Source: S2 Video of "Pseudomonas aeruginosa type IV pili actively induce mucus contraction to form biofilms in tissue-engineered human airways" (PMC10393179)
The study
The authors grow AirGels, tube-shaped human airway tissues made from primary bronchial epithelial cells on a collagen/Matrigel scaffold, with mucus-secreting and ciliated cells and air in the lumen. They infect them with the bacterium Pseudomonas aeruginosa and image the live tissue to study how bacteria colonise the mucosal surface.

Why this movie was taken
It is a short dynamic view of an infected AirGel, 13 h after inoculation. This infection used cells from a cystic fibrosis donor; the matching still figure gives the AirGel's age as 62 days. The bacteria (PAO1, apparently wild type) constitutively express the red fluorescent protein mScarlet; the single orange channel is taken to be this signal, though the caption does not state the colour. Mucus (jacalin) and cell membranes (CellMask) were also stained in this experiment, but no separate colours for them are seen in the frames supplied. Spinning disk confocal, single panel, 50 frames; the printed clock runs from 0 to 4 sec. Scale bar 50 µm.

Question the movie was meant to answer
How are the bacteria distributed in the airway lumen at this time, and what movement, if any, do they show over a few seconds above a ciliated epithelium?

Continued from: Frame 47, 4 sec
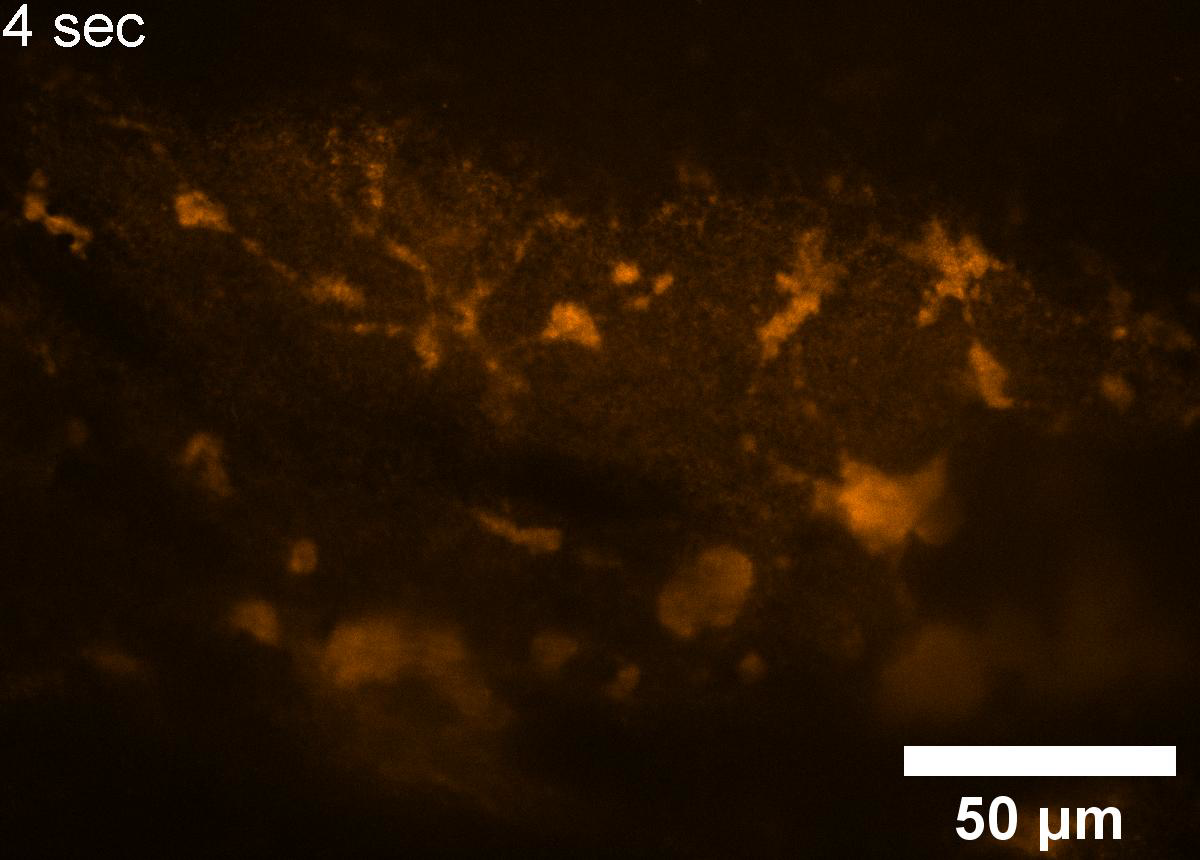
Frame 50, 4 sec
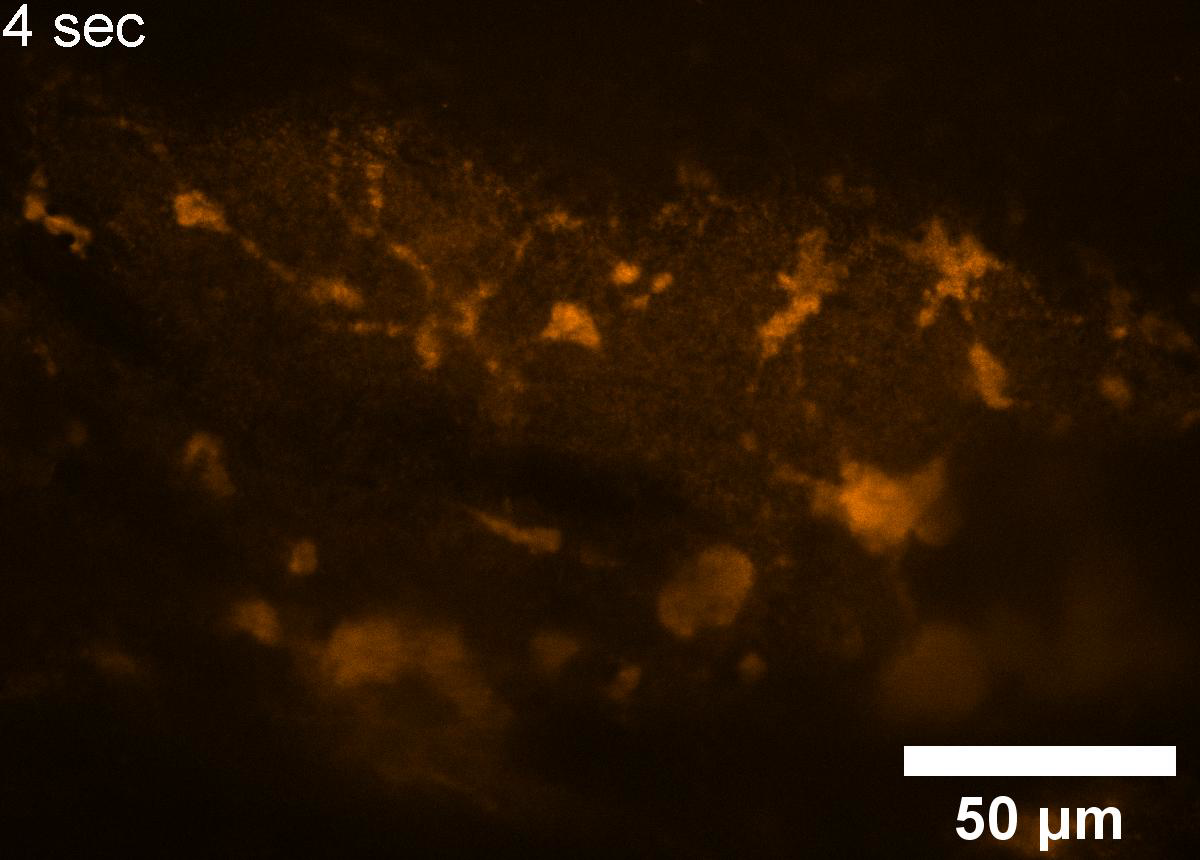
The bacterial communities end the recording as they began, held in place, while the chain's rounded cluster makes its widest swing, about 0.7 µm, in this last 0.3 s. The triangular cluster and the angular mass end the interval within about 0.02 µm of where they began it. The links between clusters do not change measurably.

Over 4.9 s, *P. aeruginosa* is therefore distributed as tethered aggregates joined by strands, surrounded by a mobile suspension. Parts of the network are shaken rhythmically without being carried away, which is probably ciliary beating transmitted into elastic mucus; attachment to the epithelium remains possible for the clusters that do not move. The chain repeats its excursion about three times per second as sampled, but at about 10 frames per second a true beat of 7 or 13 per second would look the same.

The loose bacteria are renewed within 0.2 s almost everywhere, and between the angular mass and the converging branches they also drift at a few µm per second. Swimming probably contributes to this exchange, although stirring by cilia could also produce it.

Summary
A healthy airway clears bacteria by trapping them in mucus that beating cilia carry away. In cystic fibrosis, concentrated, sticky mucus often resists this transport. Here, 13 h after inoculation, *P. aeruginosa* expressing mScarlet already occupies irregular aggregates, a few to roughly 25 µm across, at 0 sec. Thin strands join some of them, and a granular haze lies between.

Over 4.9 s two populations behave differently. The aggregates make no net progress: the triangular and elongated clusters wander by no more than about 0.3 µm and the angular mass by less than 0.1 µm. Clearance even at the roughly 2–24 µm per second measured in cultured human airway cells (PMC3553101) would have been obvious. The chain of clusters is shaken, however, by up to 0.9 µm, out and back about every 0.3 s as sampled, which is probably ciliary beating acting on elastic, tethered mucus. The haze is renewed within about 0.2 s throughout. Brighter static bodies fluctuate far less, so this is not camera noise but probably loose bacteria swimming or being stirred. The strands persist; their small changes in brightness are mostly no larger than those of the haze. Growth and aggregation happened before recording, or are too slow to see here.

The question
The movie answers much of this. Distribution is clear in every frame: the bacteria form discrete aggregates, some linked by strands, with a mobile, finely granular population between them. Collective movement is also clear: from 0 to 4 sec the aggregates show no measurable clearance, but some of them vibrate. The chain and the slender body beyond the haze have different apparent rhythms while the angular mass is still, which excludes vibration of the whole sample and points to local ciliary beating. Cilia themselves are not visible, and at about 10 frames per second the true beat rate cannot be read.

The loose bacteria move, but no single cell can be followed. Their pattern is lost faster than simple diffusion of a micrometre-sized rod should allow, so active swimming or ciliary stirring is needed; these frames do not separate the two. Between the angular mass and the converging branches the haze also drifts at a few µm per second. What holds the aggregates is not shown, because mucus and membranes are not visible. Without a non-CF comparison, the retention cannot be attributed to CF.

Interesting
1. The chain, about 35 µm long, swings together and returns each time, at about 0.3 cycles per frame. Bacteria in a groove between cells should not swing like this, so a mucus fibre is the better reading. I am confident of the motion and moderately confident of the cause. Imaging at 100 frames per second with the jalacin channel would give the beat rate and show the fibre; a mucolytic should release the chain.

2. A rounded body about 20 by 13 µm has a smooth outline, unlike the ragged clusters, and barely moves. It could be a shed epithelial cell carrying bacteria or a compact, blurred aggregate; its depth is also uncertain. Confidence is low. A z-stack with nuclear and membrane dyes would distinguish these.

3. Two dark round spots, about 4 µm across, appear beside the branched cluster at about 0.9 s, and one drifts about 2 µm before they disappear, at about 2.0 and 2.4 s. This excludes optical specks and fixed bacteria-free sites. Unlabelled debris, mucus globules or small cells passing through a fluorescent suspension would fit. I am confident that they move, not of what they are. Transmitted light would identify them, and a non-flagellated strain would test how much of the haze's motion is swimming.

